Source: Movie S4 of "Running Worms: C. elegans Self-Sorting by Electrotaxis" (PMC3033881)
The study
The authors place C. elegans on a flat agar gel in a standard DNA-electrophoresis box, apply an electric field, and film the worms from above to measure their crawling. They compare wild-type worms, mutants and worms of different ages.

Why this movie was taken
It is a test with a mixed population of 15 wild-type (N2) worms and 15 dbl-1 mutants, which lack activity of a TGF-β-related ligand of the Sma/Mab pathway. There is no fluorescent marker or colour code: worms are bright on a dark background, lit by a ring light and filmed with a monochrome camera. The strains are told apart by body size, dbl-1 worms being smaller. Single panel; field of view typically about 5 cm long. No clock or scale bar is visible in the two frames supplied. The caption says the movie lasts about 4 min; the methods give 1 frame per second for tracking, so the real time per movie frame is unsure. The voltage for this movie is not stated (120 V is given for other runs).

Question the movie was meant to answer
How are the larger and smaller worms distributed along the gel over time in the electric field, and do the two strains differ?

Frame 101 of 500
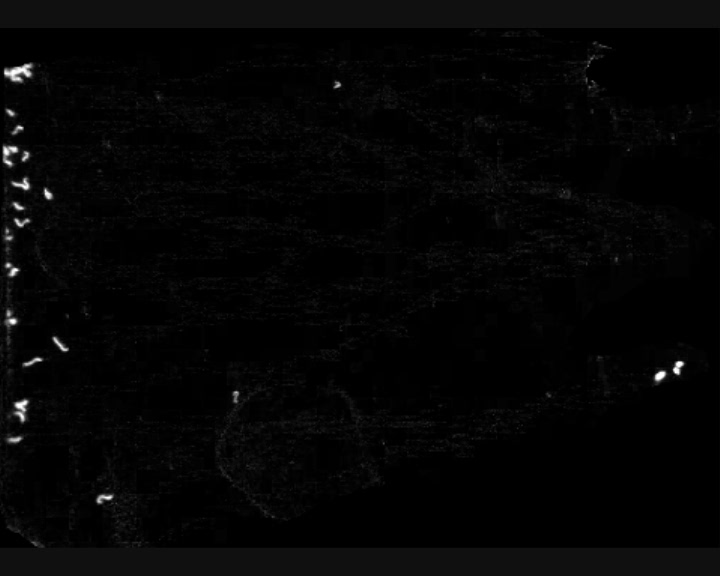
This system is a mixed population of C. elegans crawling on agar, whose nervous systems can turn an electric field into a heading. Each worm moves by passing bends along its body: motor neurons contract muscle on one side while relaxing the other, and the gel surface converts these waves into thrust. In other work, worms in a fixed, uniform field run toward the negative pole, at an angle that widens in stronger fields, and suppress sharp turns; mutants point to the AWC head neurons, whereas ASH and ASJ, implicated in rotating fields, are largely dispensable there (PMC4801214). DBL-1, a TGF-β-related ligand, sets body size through Sma/Mab signalling in the hypodermis (PMC2894779). Its loss leaves shorter worms, which may gain less distance per wave. The test is whether wild-type and dbl-1 worms spread apart in a shared field.

At this point most worms lie in a narrow band at one end of the gel, some tangled together. Their bent bodies point in varied directions, so they show no common heading, though a few lie apart, well along the gel. The band is probably the loading zone, but one frame cannot exclude accumulation near an electrode. Bending and overlap make strain assignment by size unreliable here.

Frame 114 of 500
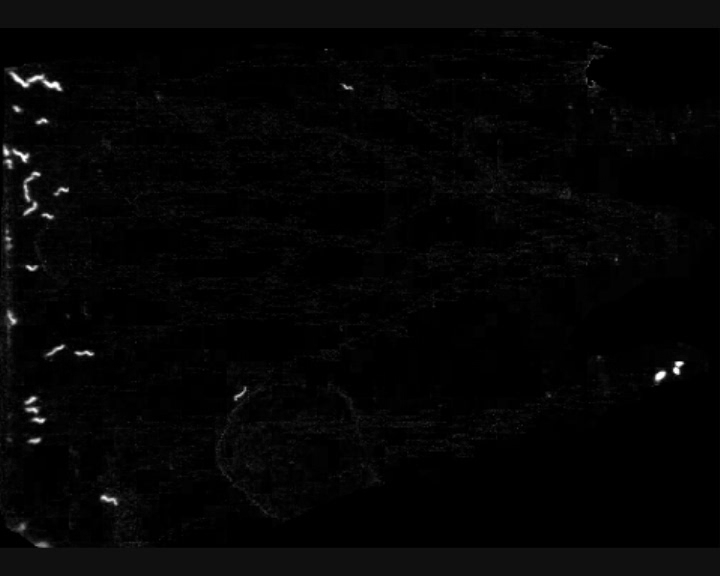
The worms are changing from bending in place to directed crawling: many now leave the crowded end and head into the gel. At first their bodies stay curled and gain little ground. Then the clump at one corner opens out, three neighbours lower in the band lie parallel along the gel, and two worms ahead of the band advance about one to two body lengths. Two isolated worms curl tightly, then straighten, resembling the omega turns that reorient worms in other work. Probably the sensory neurons have biased this turning, and the worms now suppress further turns while running.

This supports a loading zone over accumulation. A shared heading in isolated worms suggests a field response, although the edge also funnels dispersing worms inward, and the polarity is unmarked. A few worms still linger at the edge, and body size does not yet separate the strains. The brightest far spots stay fixed, so they are probably not crawling worms.

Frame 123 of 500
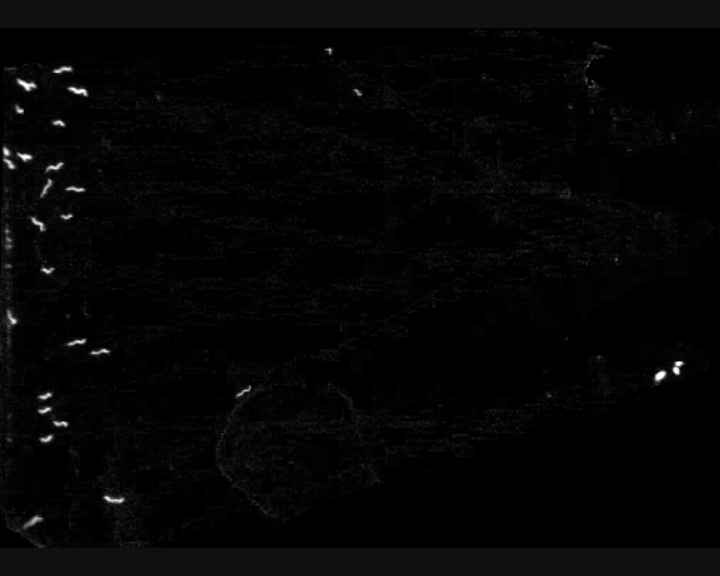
The worms are now running along the gel rather than reorienting: most of those clear of the loading edge keep a similar heading and gain roughly half to one body length, the best somewhat more, with shallow bends that probably reflect continued suppression of turning. Three of the four lower neighbours advance almost in step and one draws ahead. Contact had been delaying others. The corner trio separates, and its lead worm runs ahead. In a second touching trio, two worms briefly form a V and then part, one angled away to each side of the gel's long axis, so their headings are not yet aligned.

This strengthens the case for a shared directional cue, but two isolated worms further in barely advance, so response or motor state varies, and dispersal from the edge still contributes. Size does not yet predict progress: longer worms gain no more ground on the whole, and one short worm among the lower neighbours gains as much as any long one. A long worm crawls out at the lower corner, while a few others remain at the edge.

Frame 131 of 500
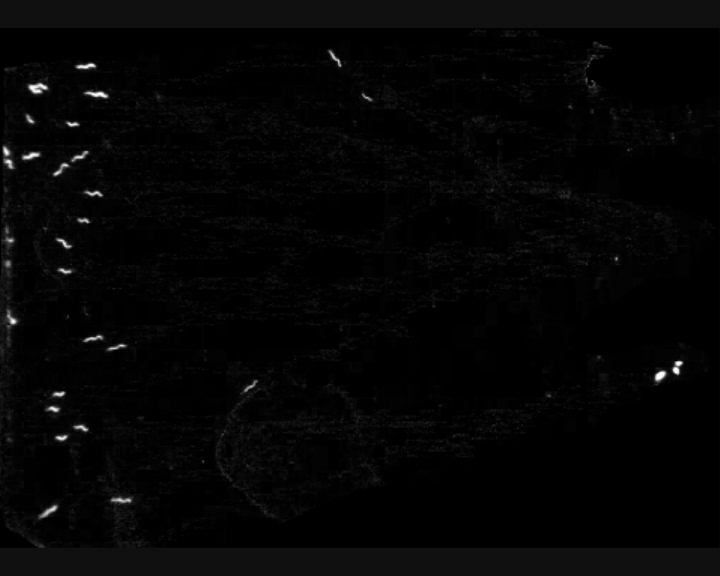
Most worms clear of the loading edge keep running forward, gaining roughly one body length or a little less, while some also steer. One worm from the touching trio starts out steeply oblique, then bends its front toward the gel's long axis and ends up nearly in line behind a neighbour. The worm below them runs obliquely the other way. Such curved correction probably comes from uneven dorsal and ventral head bending, tuned by sensory input; the opposite tilts resemble the field-dependent crawling angles known from other work, though neighbours or initial posture could also explain them.

Progress still does not follow size cleanly. A short worm keeps pace with a longer neighbour, while a long worm near the lower corner straightens but gains less than half a body length. Motor state and heading therefore matter more than length so far. The thick body near the upper corner is probably two overlapping worms, slowed by contact. Another worm extends from the upper gel edge onto the surface, while several remain at the loading edge.

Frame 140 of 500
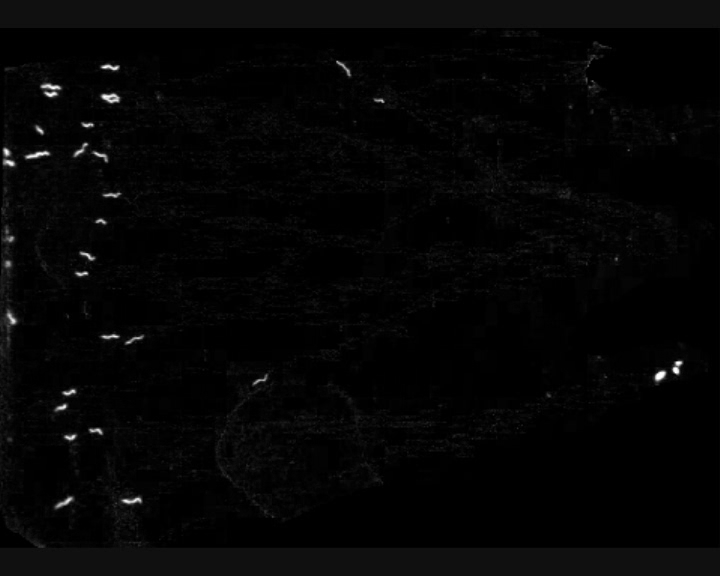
Most free worms keep crawling deeper into the gel, and their repeated steering shows that heading is still being adjusted during runs. Of the upper two worms from the former touching trio, the leader swings its front from one side of the gel's long axis to the other, while its follower climbs steeply, so its earlier alignment did not last. Alternating corrections probably arise as sensory input biases head bending, although the approaching follower may have influenced the leader. One short worm farther into the gel also curves closer to the axis.

The thick body near the upper corner resolves into two worms advancing side by side, confirming overlap. Just ahead, another bright body becomes a doubled shape, probably two worms sliding alongside each other, though a tightly folded worm is possible.

A short mid-band worm gains about one and a quarter of its body lengths, matching its longer neighbour's distance, while the long worm near the lower corner again gains less than half a length. Motor state therefore matters alongside size, and no clear strain separation has emerged. An elongated body nearer the edge barely advances and is probably two worms end to end. Several worms still linger at the edge.

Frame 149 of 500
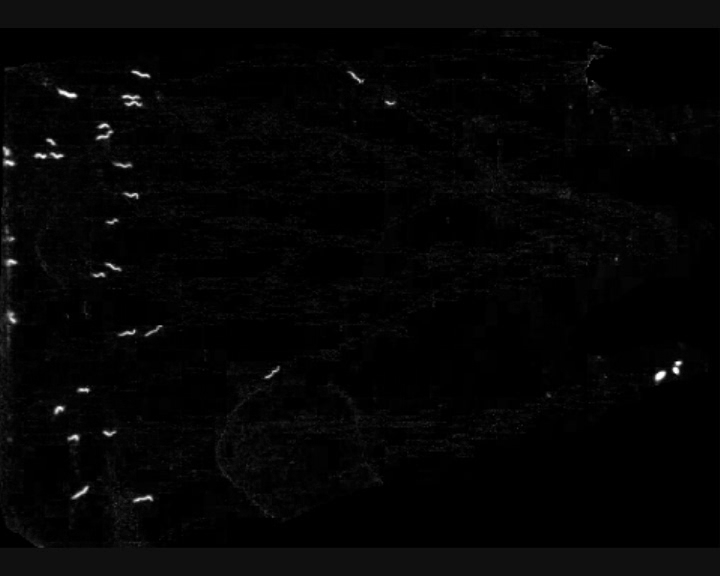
The worms keep crawling deeper into the gel, and contacts now resolve into individuals, which makes body size easier to read. The doubled body in the upper leading group opens into two parallel runners, ruling out a folded worm. Behind them, the side-by-side pair crosses into one thick overlapping body. Nearer the edge, the elongated body parts end to end into two short worms.

Among free runners, most longer worms now gain more ground than most shorter ones, about 2.2 against 1.3 pixels per frame at the median, although a long worm near the lower edge lags. This fits longer bodies gaining more distance per wave, and the short, trailing worms are probably dbl-1, but the ranges overlap.

Steering continues: the leader of the upper trio pair bends back toward the axis, while its climbing follower comes alongside a short worm. Two lower worms nearly stall, one compactly curled, perhaps turning or pausing.

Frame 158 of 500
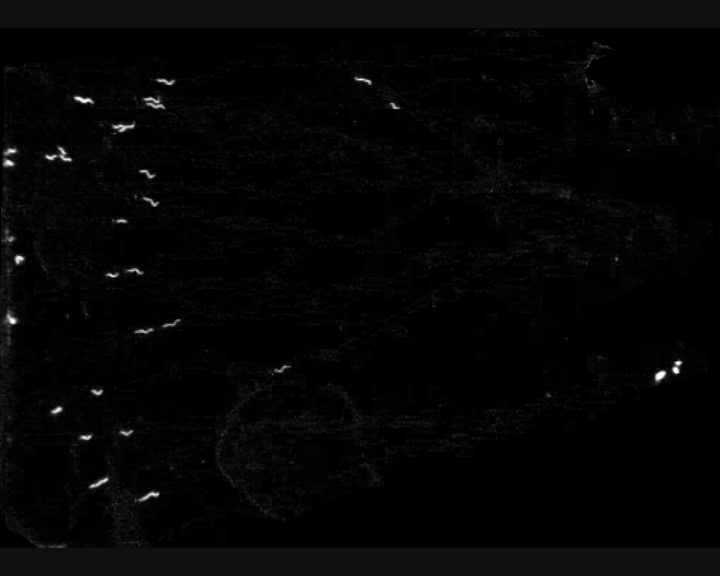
Forward running is now sorting the worms by size. Several longer runners in the upper and middle front gain about one body length or slightly more, while most shorter worms cover less ground. One short mid-band worm gains less than half the distance of the longer runner just ahead. That gap exceeds the difference in their lengths, so body scaling alone may not explain it; slower or less effective bending could contribute. The short worms remain only probable dbl-1 animals.

Size is not the whole story: the isolated worms farther in advance about half a body length or less. A long worm near the lower corner holds its place with a bent front, then resumes on a more oblique heading, which suggests a brief steering pause. A compact lower worm stays stalled.

The climbing worm from the trio slides against its short neighbour, yet both keep advancing, so contact need not stop locomotion. Nearer the edge, three short worms converge until they touch. One edge worm moves onto the gel and curls, probably reorienting, while others remain at the edge.

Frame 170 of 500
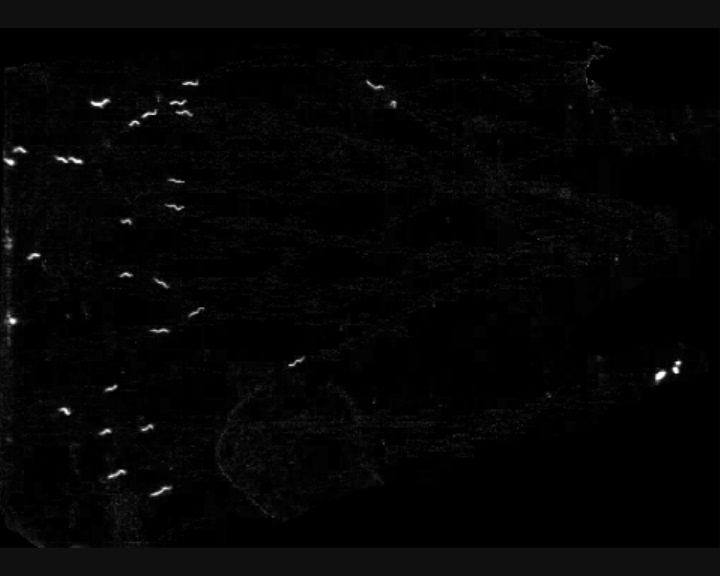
Runs of different speed are pulling the population apart, and one pair shows this directly. The climbing worm slides free of its short neighbour and gains nearly twice its distance on the same oblique heading. Several longer runners in the upper and middle front cover about one to one and a half body lengths, while the short mid-band worm barely advances. Probable dbl-1 animals therefore fall behind, through smaller steps, slower bending or more pausing.

The link to size still has exceptions. Two short lower worms match a long neighbour, and the long worm by the lower corner gains less than they do.

Motor state also shifts. The compact lower worm opens and starts to creep, and the curled edge worm straightens into a run along the gel, so its curl was probably a reorientation. Far ahead, one isolated worm speeds up, but another curls and stalls. Two neighbouring mid-band runners steer onto opposite tilts, so individual steering persists within the shared heading.

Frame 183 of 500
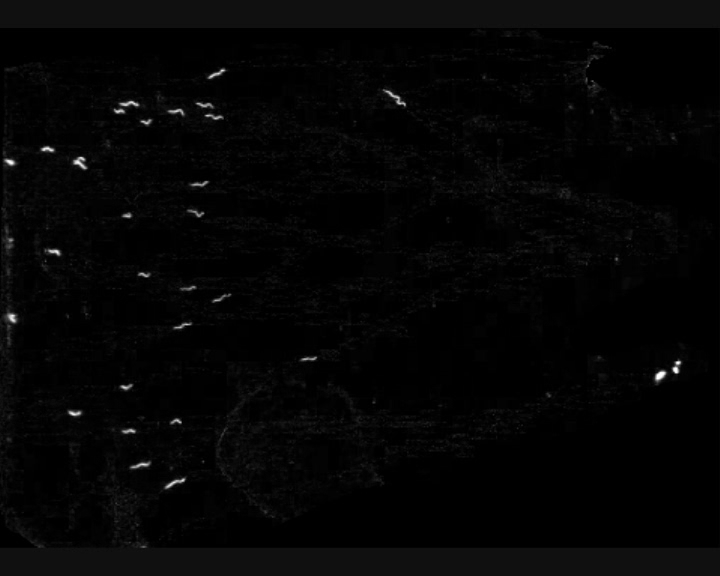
The worms' rate of progress now depends visibly on pauses and turns as well as running speed. The lagging short mid-band worm curls, swings almost across the gel's axis, then straightens back along it with almost no net gain. Its lag here therefore reflects reorientation, not just small steps.

The thick pair in the upper band opens into a longer and a shorter worm side by side, and the longer one pulls ahead by about half a body length, the outcome expected if the shorter is dbl-1. Yet the two short lower worms that kept pace before now equal or outrun the long worms below them, so size alone does not set speed.

Contact also delays some animals. Nearer the edge, the bunch of three short worms closes up and they cross one another, together gaining well under a body length. Far ahead, a runner reaches the stalled worm, and they now probably lie end to end.

One mid-band runner levels out while its neighbour stays oblique, so steering remains individual.

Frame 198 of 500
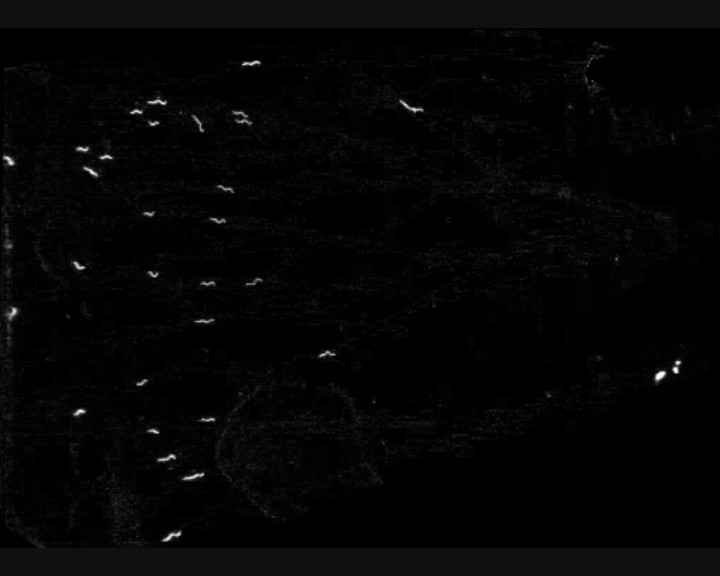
The worms keep a shared heading, yet individual motor states still override size in setting rank. The short runner in the lower group gains about two of its own body lengths and overtakes the long worm below it, while the other short runner there also outpaces that worm. The short mid-band worm that had just reoriented now runs about one and a half lengths along the gel, so its turn only delayed it. In contrast, another short mid-band worm, a little below, gains less than one body length and bends sharply, as its run is interrupted in turn.

One worm breaks free of the crossed group near the edge and pulls ahead, so contact was probably holding it back; the remaining straight, oblique body is probably the other two lying almost in line. A longer upper runner swings its front steadily away from the axis until its body lies steeply oblique, a gradual steering curve rather than an omega turn.

A new worm crawls from the lower side of the gel, heading inward and along it, so the visible population is still growing. The far end-to-end body advances without parting, so it could instead be one long worm. The compact lower worm stays nearly stalled.

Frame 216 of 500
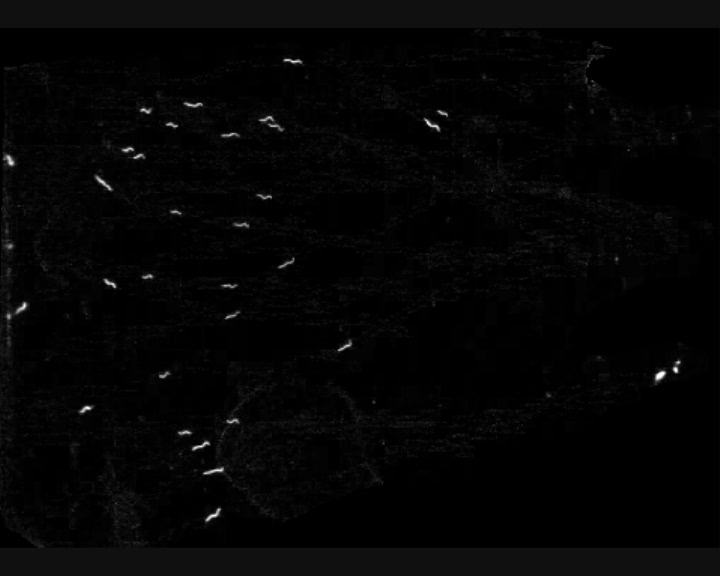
The worms keep running along the gel, with steering and pauses still setting each animal's progress. The upper runner that had swung steeply oblique curves back almost in line with the gel, so it still adjusts its heading toward the shared one, probably through sensory bias on head bending.

The interrupted short mid-band worm backs up by less than one body length, curls, then creeps forward, resembling a brief reversal and turn. The worm behind it gains more than two body lengths and nearly halves the gap.

Size predicts speed only loosely here. Near the edge, two short neighbours run two to three of their own lengths, at least twice the distance of the straight, oblique body beside them, which is probably two short worms in line and slowed by contact. The long newcomer on the lower side also covers about two body lengths. Strain assignment remains tentative.

The far body opens into a longer and a shorter worm, confirming a pair, not one long worm. A lingering worm leaves the loading edge, so recruitment continues.

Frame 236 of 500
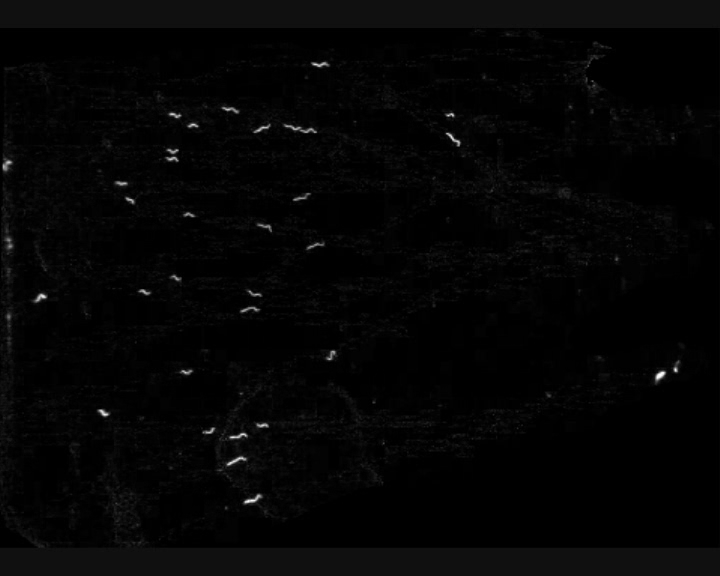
The worms keep running deeper into the gel, but one interrupts its run to reorient. The isolated worm ahead of the lower group first hardly moves, then backs up by about one body length and curls into a tight hook. This resembles the reversal and omega turn known from other work, in which backward command neurons take over before a sharp bend resets heading. Because its neighbours keep going, an individual switch is likelier than a change in the field.

The straight, oblique body near the edge separates into two short worms that run on at about one and a half lengths each, so contact rather than large size had made it slow.

Longer runners often gain more ground, yet one short upper worm covers over three of its body lengths, catching up beside its partner. Any strain difference is thus still overlapped by individual variation. Far ahead, the longer worm pulls away obliquely while its shorter companion advances less than a body length.

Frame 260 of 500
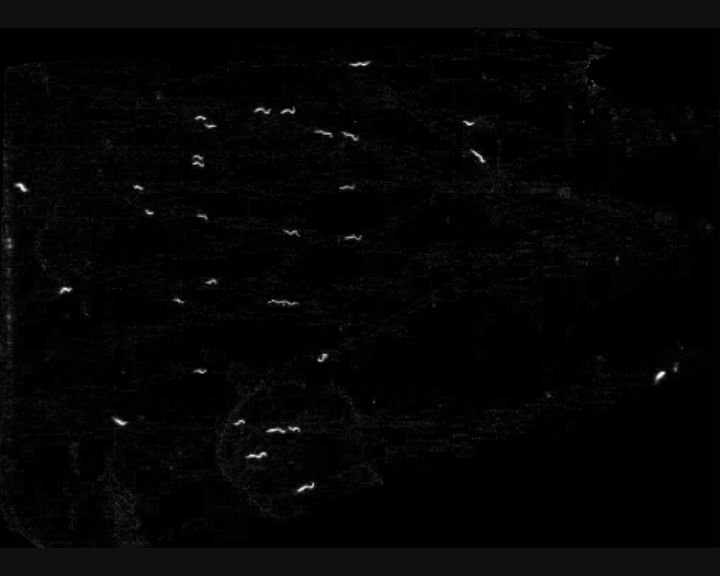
The worms are still running in a shared direction, and the front of the main group is now made up mostly of longer animals. Longer runners gain about half as much distance again as shorter ones, yet both cover roughly one and a half to two body lengths. This suggests that smaller bodies take smaller steps, rather than that the probable dbl-1 worms have lost the directional response. The spread remains wide: two short mid-band worms gain about two and a half lengths, while a long worm in the lower group gains only one.

The hooked worm briefly opens along the gel, then bends again and slips slightly back. A single omega turn followed by a run now looks less likely; repeated switching between motor states would fit better.

Contacts both form and dissolve. The upper in-line pair separates as its leader pulls ahead, while a longer mid-band worm climbs into its neighbour and they cross, ending almost in line. The oblique upper runner curves back to the gel's axis. Another worm leaves the loading edge, so recruitment continues.

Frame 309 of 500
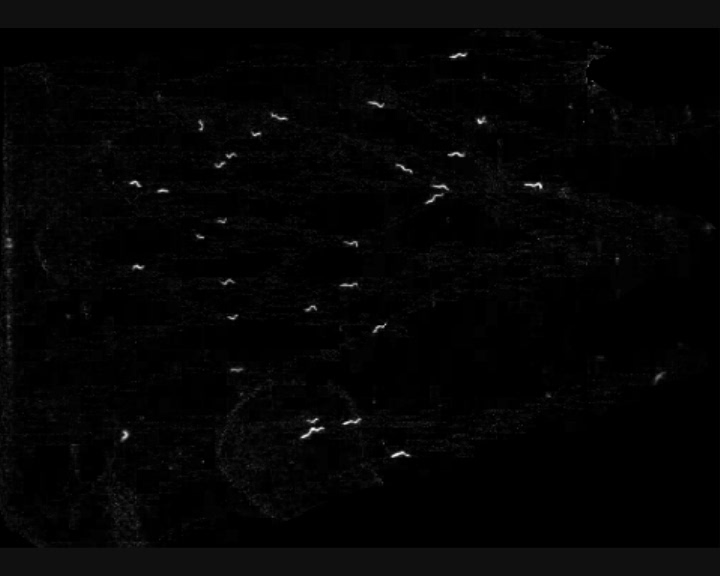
The worms are now sorting more clearly along the gel: longer runners at the front gain about four to five body lengths, while many short mid-band worms gain only one to four. Smaller steps probably explain part of this gap, and interrupted runs add to it. One short mid-band worm backs up, bends sharply and gains only about one length. The short far worm inches on, then curls. Strain remains inferred from size, but the lagging animals are probably mostly dbl-1.

Interruptions are not confined to stragglers. In the upper pair, the rear worm backs up and curls tightly before resuming its heading, as in a reversal and omega turn, while its partner runs on. The hooked worm opens into a sustained oblique run, so its repeated bending has given way to a forward state.

Contacts reshuffle order. The rear worm of the in-line mid-band pair climbs past its bent, slowed partner; in the lower group, a longer worm passes a short one, which curls and then meets another long worm. Yet a late starter from the loading edge, itself short, covers the most ground of all, nearly eight of its own lengths. A short body can therefore run as far as a long one when uninterrupted, and position also reflects departure time.

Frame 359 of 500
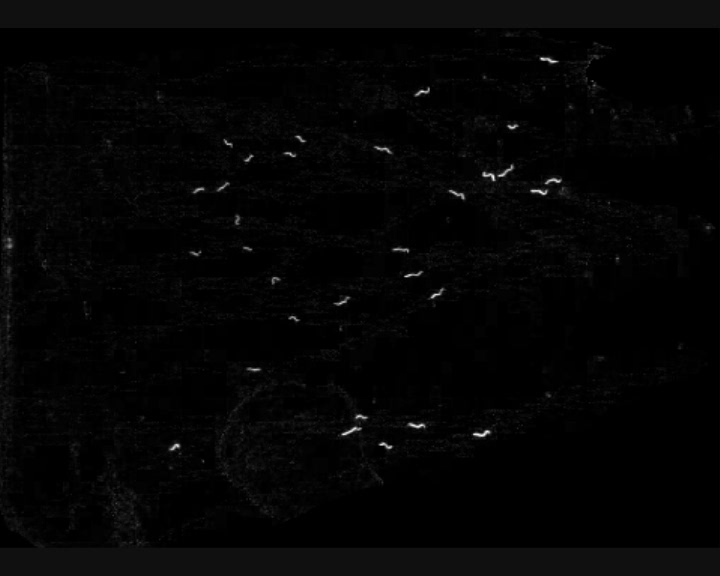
The worms are still travelling together along the gel, but reorientation now holds up several longer leaders, so the size sorting I described last time advances less cleanly. The front runner slows, curls tightly twice and backs up, then reopens obliquely with about one body length gained, letting the worm behind draw level. A longer upper worm folds almost double and then runs on. Another leader curls back into its follower before the two part. These episodes resemble reversal and omega turns. Because the first two worms return to the shared heading, a persistent directional cue, with sensory neurons re-biasing steering after each turn, fits better than dispersal from the edge alone.

Short worms are not uniformly slow: one lower mid-band runner gains about five of its lengths, matching longer neighbours, while another stops crosswise and is overtaken. In contrast, two uninterrupted longer upper worms gain about four to five of their longer lengths. Size probably sets step length, while run continuity decides how much distance accumulates; strain identity remains inferred.

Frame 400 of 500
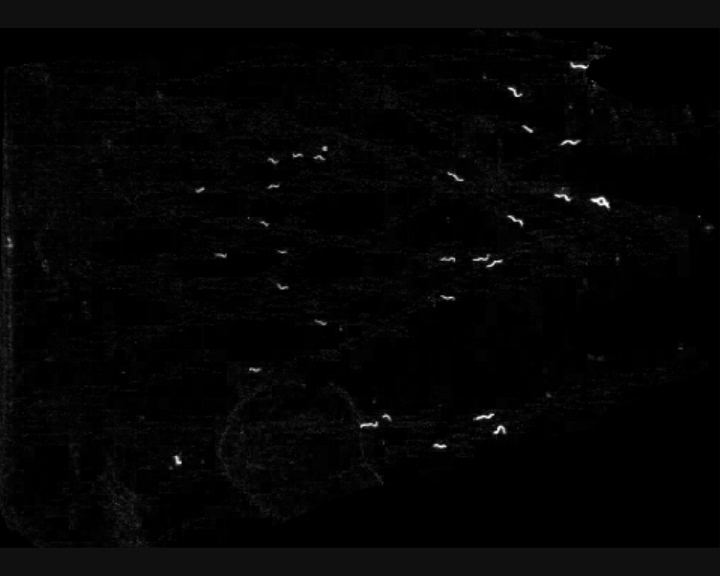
The population is now separating into two groups: mostly longer worms lead through the upper and middle gel, while about a dozen shorter, probably dbl-1, worms trail across a widening gap. Many trailing worms still hold the shared heading, and several gain nearly four body lengths, although three or four scarcely advance. Their lag therefore fits smaller steps and interrupted runs better than loss of field sensing. One mid-band worm of intermediate length, overtaken earlier while bent, gains about six lengths and draws level with longer runners; it is probably wild-type, so run continuity had held it back.

Motor switching continues in both groups. The lower leader runs forward, then backs up by over one length and bends into a U, a reversal likely leading to an omega turn, as its follower nearly catches up. Among short worms, one coils tightly, whereas the crosswise one straightens and resumes running.

Contact also persists: the two front runners overlap and advance slowly as a looped pair. The uppermost leader stops near the gel's irregular boundary, perhaps physically obstructed.

